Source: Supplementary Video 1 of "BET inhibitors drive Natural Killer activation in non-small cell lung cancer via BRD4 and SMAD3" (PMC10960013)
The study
The authors ask whether BET inhibitors (BETi; epigenetic drugs that block the bromodomain proteins that read acetylated histones) affect immune responses to non-small-cell lung cancer. They use immune cells from patients' surgical tumour samples, cell lines and mice.

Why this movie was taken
It belongs to the 2D co-culture assays of tumour cells with immune cells. NCI-H23 human lung cancer cells (not stained, seen in transmitted light) are cultured with patient-derived tumour-infiltrating leukocytes (TILs, a mix of lymphocytes, monocytes and NK cells), stained with a green live-cell dye. Left panel: vehicle (DMSO). Right panel: the BETi OTX015 (1 µM in the methods). In these assays, immune cells are pre-treated for 24 h and treatment continues during co-culture, with IL-2 and IL-15 added. Filmed with an Incucyte live-cell imager. Scale bar 400 µm; printed field 1.02 x 0.74 mm. No clock is printed; frame interval and total duration are not stated.

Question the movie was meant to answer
How do the tumour cells and the green TILs behave over time in co-culture, and does this differ between vehicle and OTX015?

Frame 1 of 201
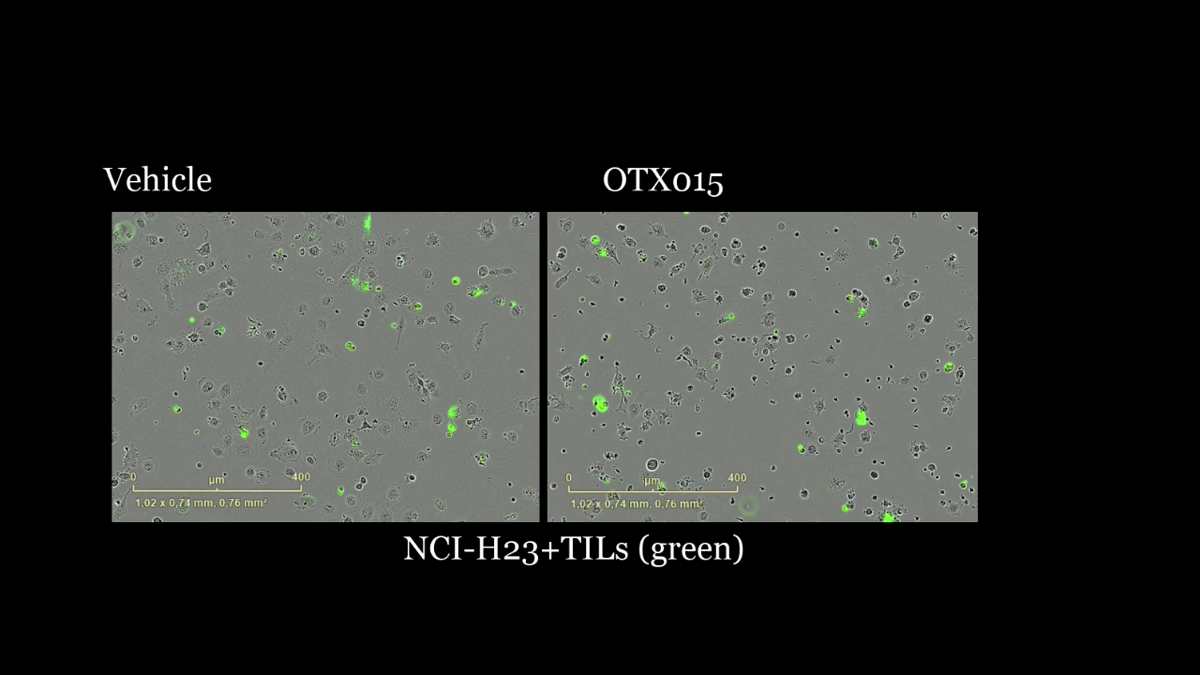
This is a small model of tumour immunity: adherent NCI-H23 lung cancer cells share a dish with leukocytes taken from a patient's tumour. Cytotoxic T and NK cells normally crawl over targets, form a synapse and deliver perforin and granzymes, while monocyte-lineage cells can engulf debris or modulate the lymphocytes. IL-2 and IL-15 sustain the lymphocytes. Because the TILs come from another person, any T-cell attack could be partly alloreactive. OTX015 displaces BET proteins such as BRD4 from acetylated chromatin, so it should act by changing transcription, in the pre-treated TILs and, during co-culture, in the tumour cells too.

At the start, the tumour cells are sparse and at mixed stages of attachment: some are spindle-shaped or spread, many still rounded with ruffled or granular margins. Dye-bearing TILs are few in both wells, some alone and several already touching tumour cells, though contact alone does not show killing. The largest labelled bodies are too big for single resting lymphocytes and are probably macrophage-like cells, clusters or dye-bearing tumour cells. The OTX015 field holds more small, dark, unlabelled bodies, roughly lymphocyte-sized; these could be poorly stained TILs or dying cells. The two fields therefore do not start identical, and later differences must be judged against that.

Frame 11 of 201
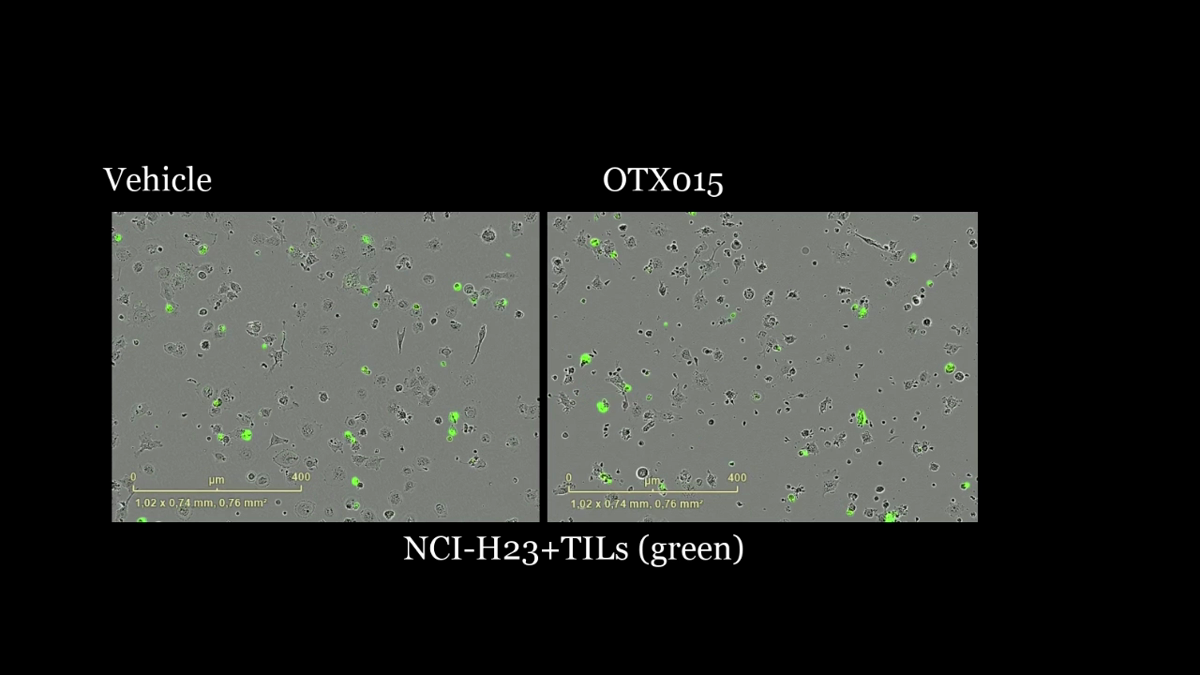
The two populations are behaving differently: motile leukocytes are changing position and contacts, while most tumour cells stay anchored and remodel their shape. In the vehicle field, small dye-bearing TILs have left some sites and appeared at others, several beside tumour cells, whereas the large labelled bodies have barely moved. That split fits amoeboid lymphocyte crawling versus adherent macrophage-like cells or dye-bearing tumour cells. However, the movie advances in steps, so individual paths, contact times and drift cannot be resolved.

Some unlabelled cells, probably NCI-H23, are now more elongated: slender cells stand out in the middle of the vehicle field, and a long spindle has appeared near the upper edge of the OTX015 field. This probably reflects actin-driven spreading and migration. A branched vehicle cell seems to have been replaced by a rounded one, which could be rounding, division or turnover.

Neither well shows clear tumour-cell loss. The small dark bodies remain more numerous with OTX015, as at the start, so no drug effect can be inferred yet.

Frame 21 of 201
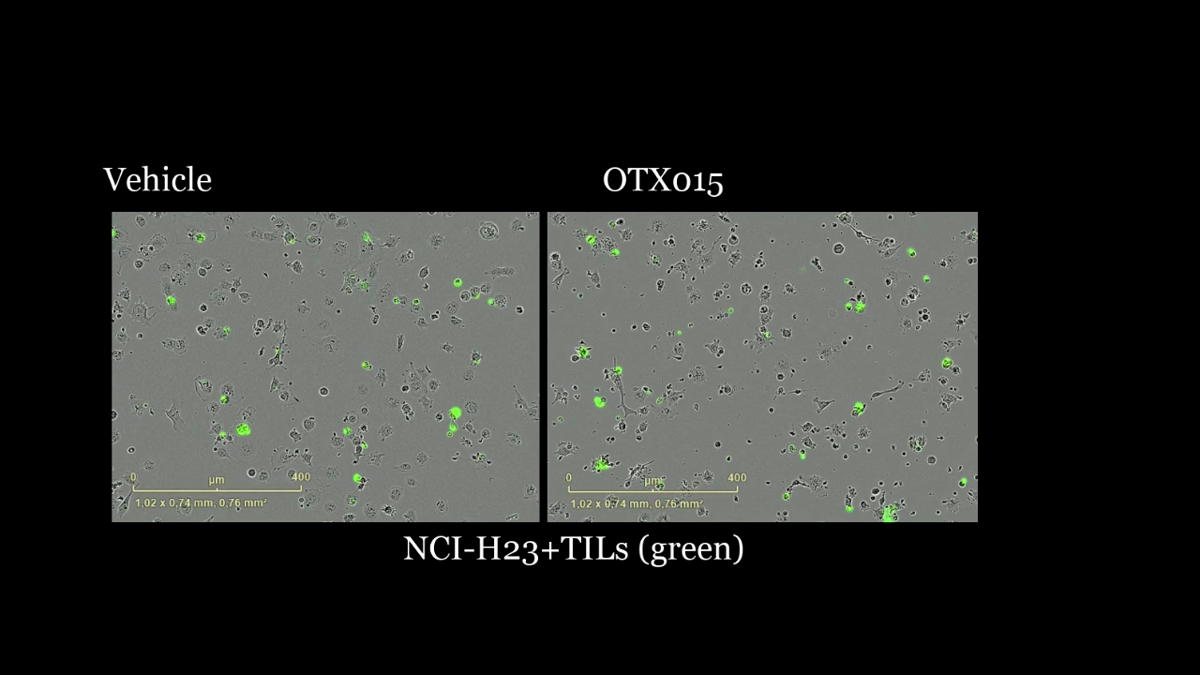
Tumour cells in both wells keep extending and retracting rather than spreading steadily, so the elongation noted earlier was partly transient. In the vehicle field, the long spindle is gone and a compact cell with a dye-bearing spot at its edge sits near its former lower end; retraction, division or injury could each explain this.

Two unlabelled cells now look as if they are dying, and neither has a labelled TIL against it. With vehicle, a spiny cell that had rounded up has swollen into a granular sphere about 35 µm across with a pale rim, as membrane failure and water entry would produce. With OTX015, a dark round cell about 20 µm wide has become a dense core ringed by small blebs, which fits apoptosis. Unstained leukocytes, drug or culture stress could be responsible.

With OTX015, a tumour cell touching a labelled TIL has instead grown a long process ending in a broad, fan-like lamella, so that contact has not stopped its actin-driven protrusion. Small dark bodies crowd around at least two large labelled bodies there, probably through leukocyte clustering or capture of debris. Wider tumour-cell loss remains unclear in both wells.

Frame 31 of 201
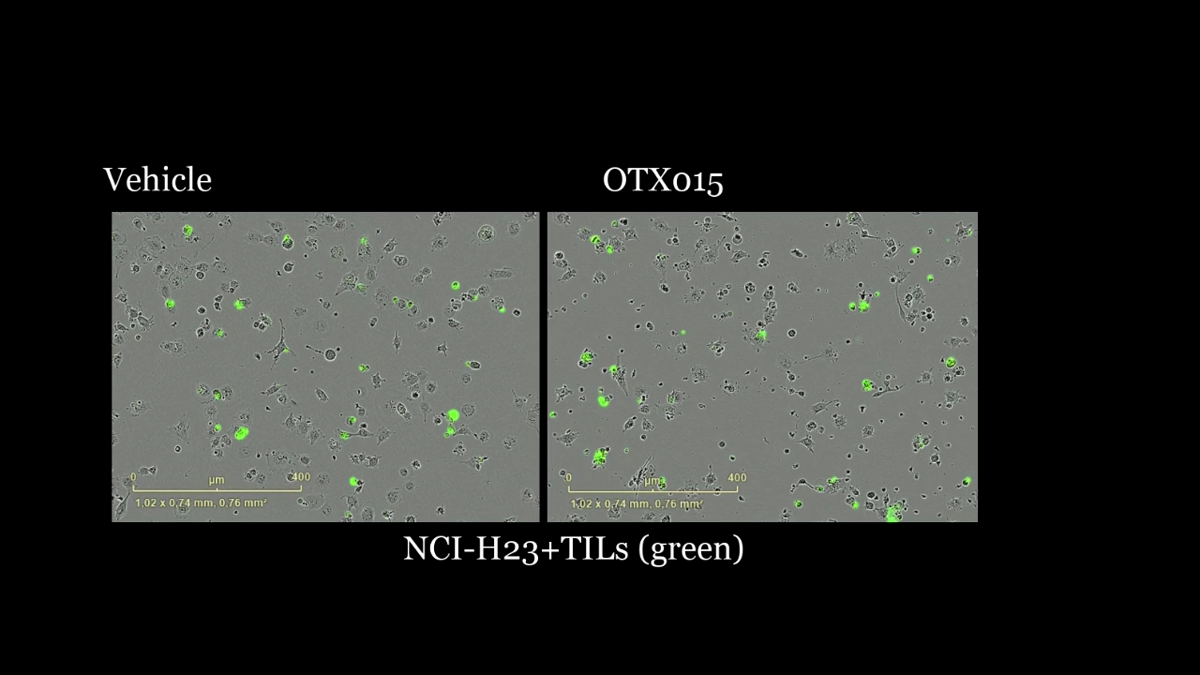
TILs are still sampling tumour cells, and the touched tumour cells remain mechanically active. With OTX015, the TIL at the tip of the lamella-bearing cell has separated, and two dye-bearing cells now lie along that cell's neck and body. They may have come from the labelled pair just above, which is gone, but the step between images hides their paths. The tumour cell is still attached and spread, so repeated contact has not yet ended in visible lysis. Elsewhere, a large labelled body has travelled about 50 µm and now lies close to a tumour cell that has changed from a spindle to a shorter, branched form, so large label-bearing cells or clusters can also create contacts by moving.

In the vehicle field, a tumour cell with a labelled spot at its base has spread into a star shape, and new labelled cells sit beside others. Such protrusion needs working actin and adhesion, so this cell is probably viable. A very flat cell in the middle has instead rounded up, leaving a thin trailing strand, with no label on it; this fits mitotic rounding or detachment.

Neither well shows wider tumour-cell loss, and the small dark bodies remain more numerous with OTX015, as they were initially.

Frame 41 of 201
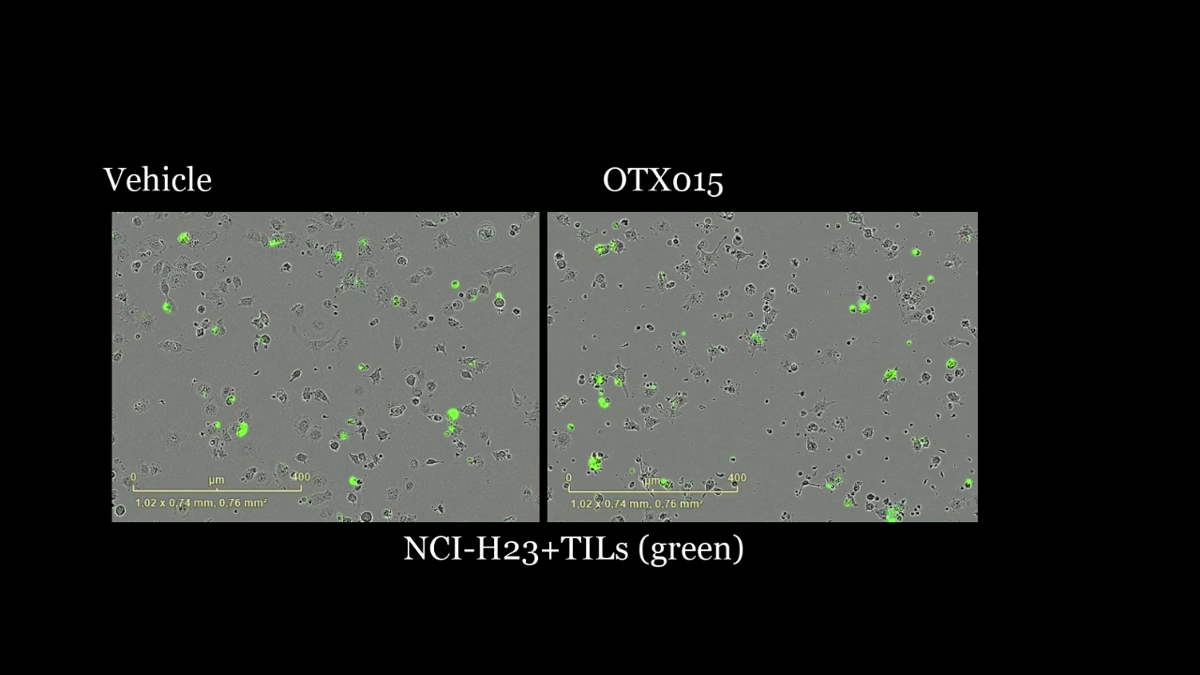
Tumour cells are changing shape more visibly than they are dying, and TIL contact has mixed outcomes. In the upper part of the OTX015 field, a long process has thinned but still stretches past a crowded group of compact, granular cells, so that cell has not retracted. The blebbed cell beside it now carries larger, paler bubbles around its dense core, as membrane swelling after apoptosis would give.

A TIL on a spindle cell with OTX015 has shifted from its flank onto its body, while the tumour cell has grown several pointed protrusions and stays attached. This fits a crawling leukocyte on a target whose actin and adhesions still work. I should qualify my earlier split: one large labelled body has moved a further 60 µm or so while the tumour cell it approached stayed put, so it is probably motile itself.

In the vehicle well, a broad, thin cell occupies the site of the rounded cell with the trailing strand, which fits re-spreading. The star-shaped cell beside a TIL has apparently contracted into a round body with dye at its edge. Elsewhere, a granular cell touching a TIL now looks smooth and round, compatible with mitosis or early injury. Neither field shows clear net tumour-cell loss.

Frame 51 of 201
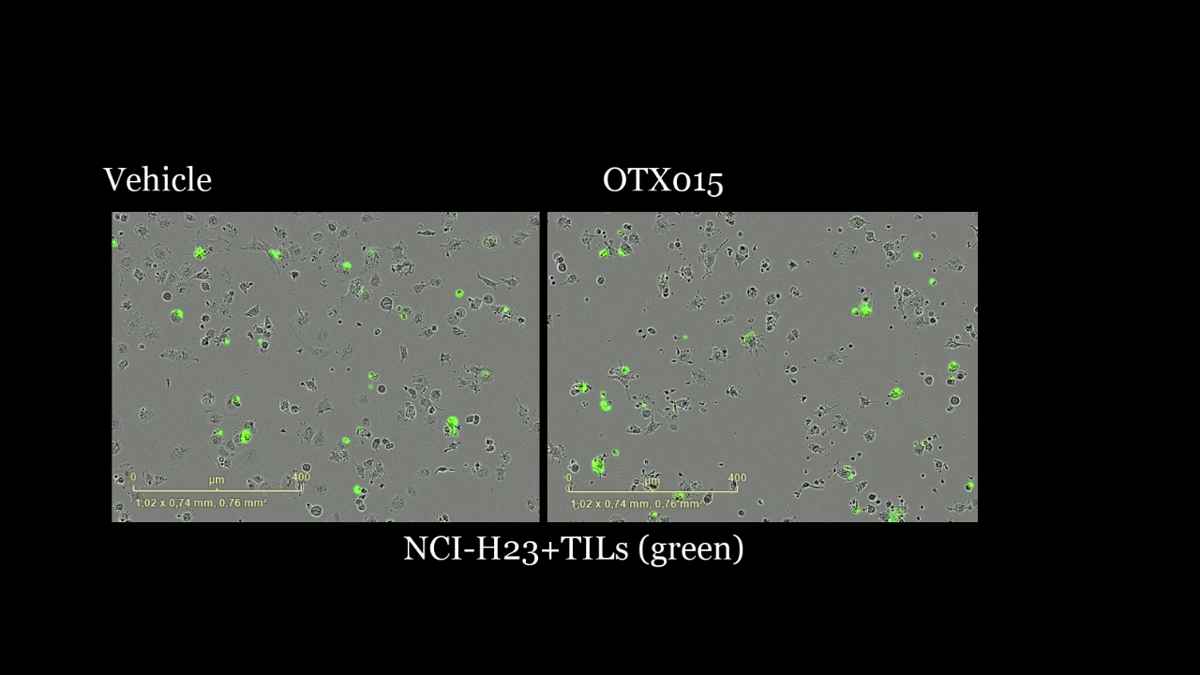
The vehicle culture now gives its best evidence that tumour cells are cycling while TILs patrol them. Two spread cells, one beside a labelled pair in the upper part of the field and one near the lower edge, have been replaced by large, smooth, round cells with a dark bar across the middle. The bar is probably a metaphase plate: dividing epithelial cells typically loosen their adhesions and round up as the spindle aligns the chromosomes. A third, spiny cell next to a large labelled body has become two bean-shaped cells pressed together, as expected around cytokinesis. Rounding alone is therefore a poor sign of killing here.

Other rounding is ambiguous. The tailed vehicle cell carrying a labelled body has apparently retracted into a ball with a dye-bearing cap, and a smooth round cell now lies where a star-shaped cell was, beside labelled cells. Either could be pre-mitotic or injured by TILs.

With OTX015, several contacted tumour cells stay anchored and spiny, but many cells look more compact than the flatter vehicle cells. Cells now cover about 30% of the vehicle field, up from 25% at the start, against a nearly unchanged 27% with OTX015, where free small dark bodies have become fewer.

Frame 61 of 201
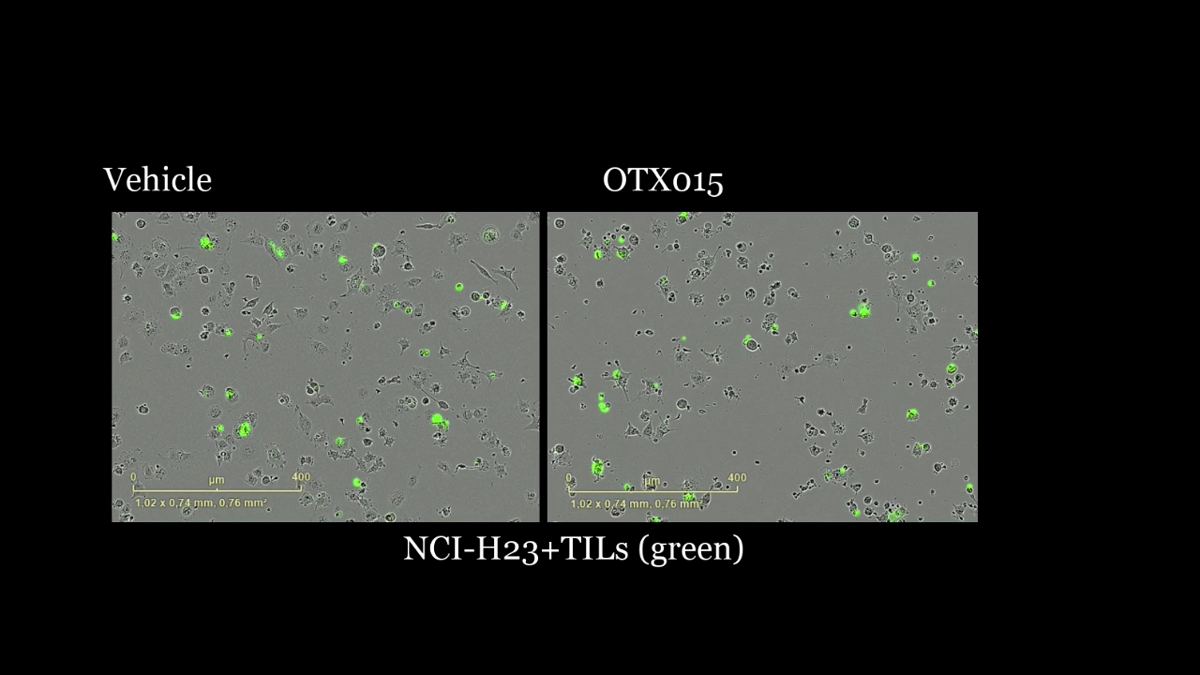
The vehicle-treated tumour cells are completing division despite nearby TILs. Near the lower edge, the round cell with the probable metaphase plate has been replaced by two similar granular cells side by side, and the bean-shaped pair has separated into two flat cells. The upper plate-bearing cell has also given way to flatter, granular cells beside the same labelled pair. Anaphase itself falls between images. Elsewhere, a broad cell bearing diffuse dye has become a large smooth sphere with a labelled cap, which could be mitotic rounding or early injury.

Migration and spreading also continue: two long spindles lie near the right side of the vehicle field, and a thin tether joins a flat cell to a compact one, probably a trailing tail or a late link between daughters. A labelled pair in the middle has left its site.

With OTX015, a spiny cell in contact with a TIL has become round, while another contacted cell keeps long processes. Cells cover about 33% of the vehicle field but only about 26% with OTX015, so the wells are beginning to diverge, through vehicle growth rather than obvious lysis under drug.

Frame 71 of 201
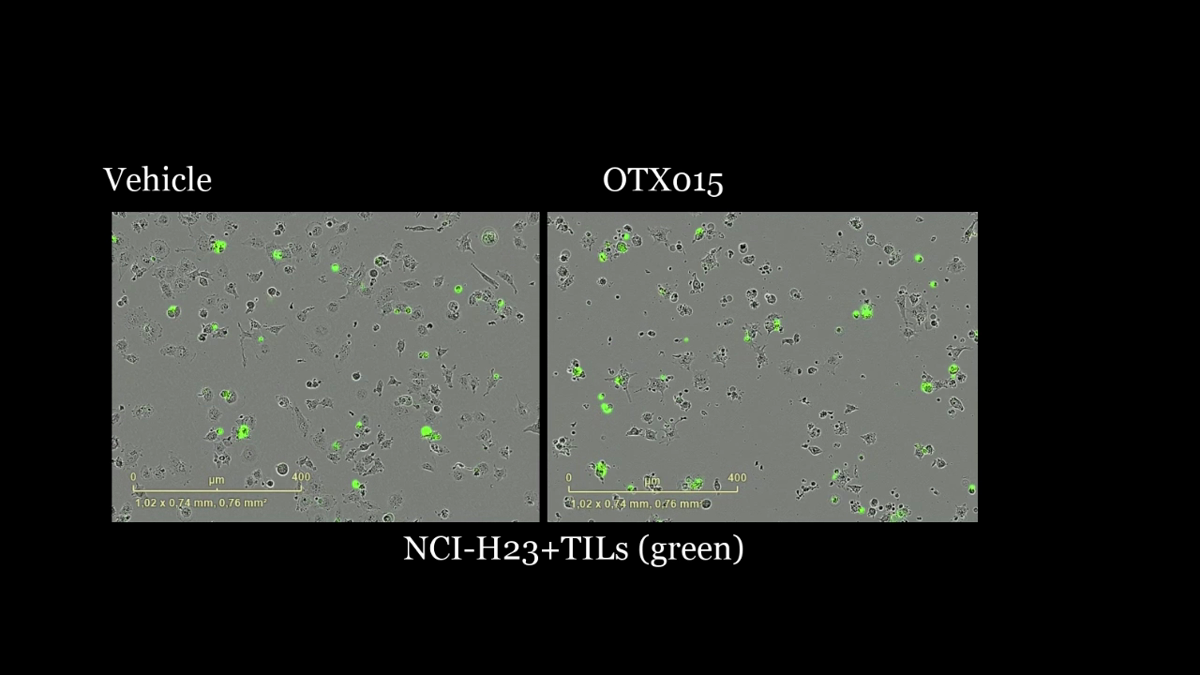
The interval shows why rounding has to be followed to its outcome. In the vehicle field, the large sphere with a dye-bearing cap has become smaller and darker, with dye spread around its margin. No spread daughters have clearly emerged, so injury or leukocyte engagement now looks more likely than simple mitosis, though neither is proven. Farther down, a flat cell has been replaced by two compact, similar-sized cells side by side, which fits division, while the refractile cluster above them has given way to smaller dark bodies, possibly fragments of dying cells.

A vehicle tumour cell beside a TIL has drawn out a long process and remains attached, and the tether seen earlier is gone, through retraction or severing. An elongated labelled body has contracted into a compact one over a tumour cell, as a motile leukocyte can.

With OTX015, irregular, spiny cells occupy the site of the rounded TIL-contacted cell, suggesting that it re-spread or divided. A labelled body has also joined another near the right side. Neither well shows clear net tumour-cell loss.

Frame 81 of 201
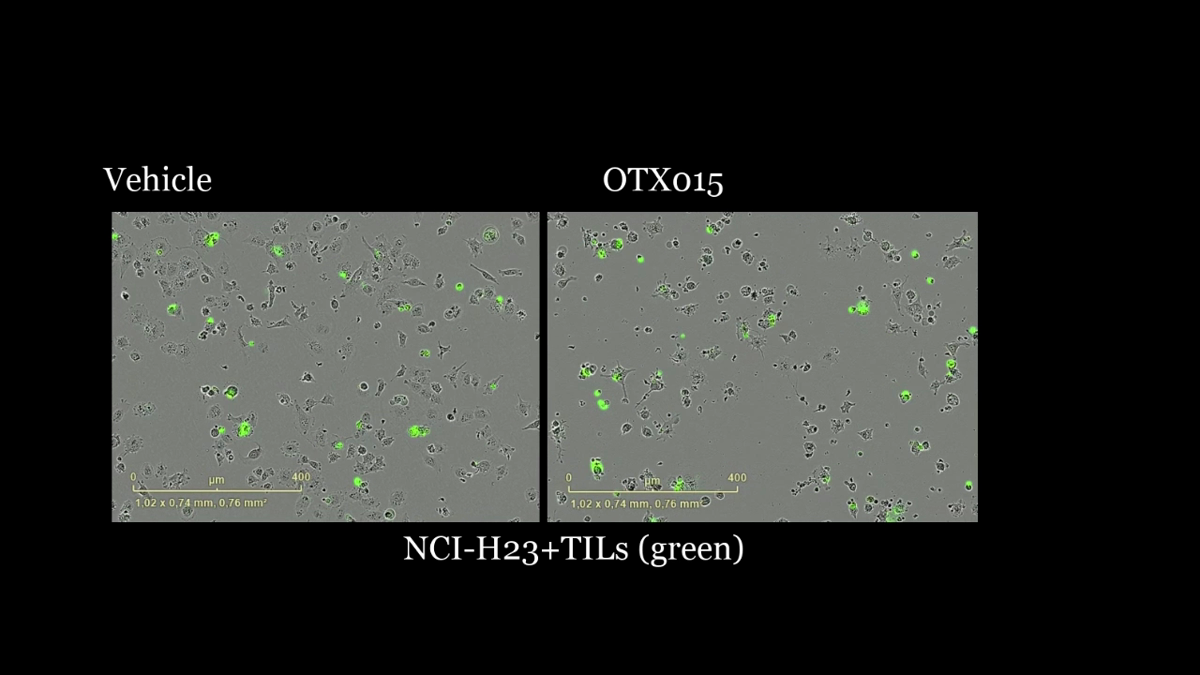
The vehicle tumour cells recover from rounding more often than I had allowed. At the site of the dye-capped sphere, a flattened cell with diffuse dye and a long process has appeared, which fits re-adhesion or mitotic exit. This weakens my earlier lean toward injury, although a neighbouring cell could have moved in. A second rounded cell has probably stretched into a spindle.

Other cells go the opposite way. The long-branched cell beside a TIL has withdrawn much of its process, while a cell with patchy dye has become a smooth, dye-bearing ball; both could be normal remodelling or early damage. A nearby TIL has shifted onto a spread tumour cell, and the large labelled sphere has become irregular and flatter, as a spreading macrophage or loosening cluster might.

With OTX015, a contacted spiny cell has grown a long downward process, so its cytoskeleton still works. One labelled body has left its partner near the right side. Neither well shows clear net tumour-cell loss.

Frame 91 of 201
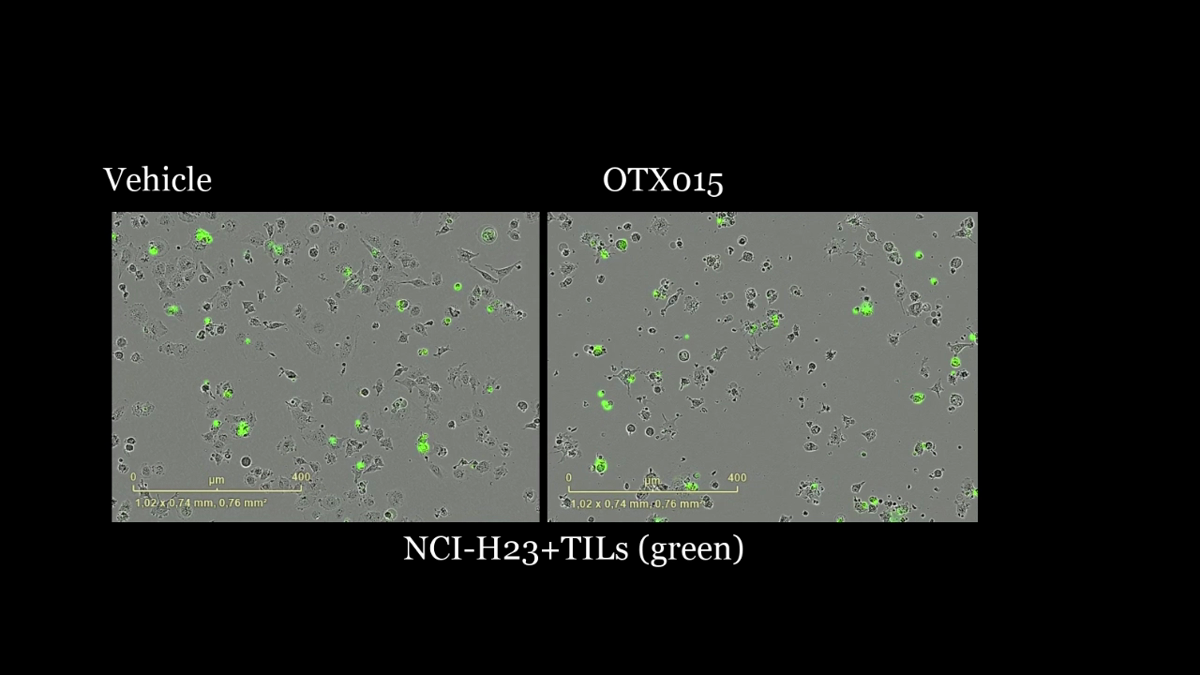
The vehicle tumour cells keep switching between flat and elongated states, which requires rapid actin remodelling and adhesion turnover. In the middle of that field, two flat cells have drawn out long, thin processes, while another lies thin and disc-like around its nucleus; these cells are probably viable. The cell whose process was shrinking beside a small TIL has apparently become a flat, granular cell, so retraction there did not lead to visible death.

Two other vehicle contacts look less benign. The smooth, dye-bearing ball has given way to a lumpy, granular cluster with less spread-out dye, compatible with blebbing, but also with re-attachment or leukocyte rearrangement. Where labelled cells lay on a spread tumour cell, a dark-rimmed round cell now carries dye along one side; mitosis or early injury could explain it. The flattened labelled body has compacted again and shifted, favouring a motile cell or cluster.

With OTX015, the contacted spiny cell has withdrawn most of its long process but remains attached. Cells now cover about 35% of the vehicle field against about 27% with OTX015; the gap comes from vehicle expansion, not from abrupt loss in either well.

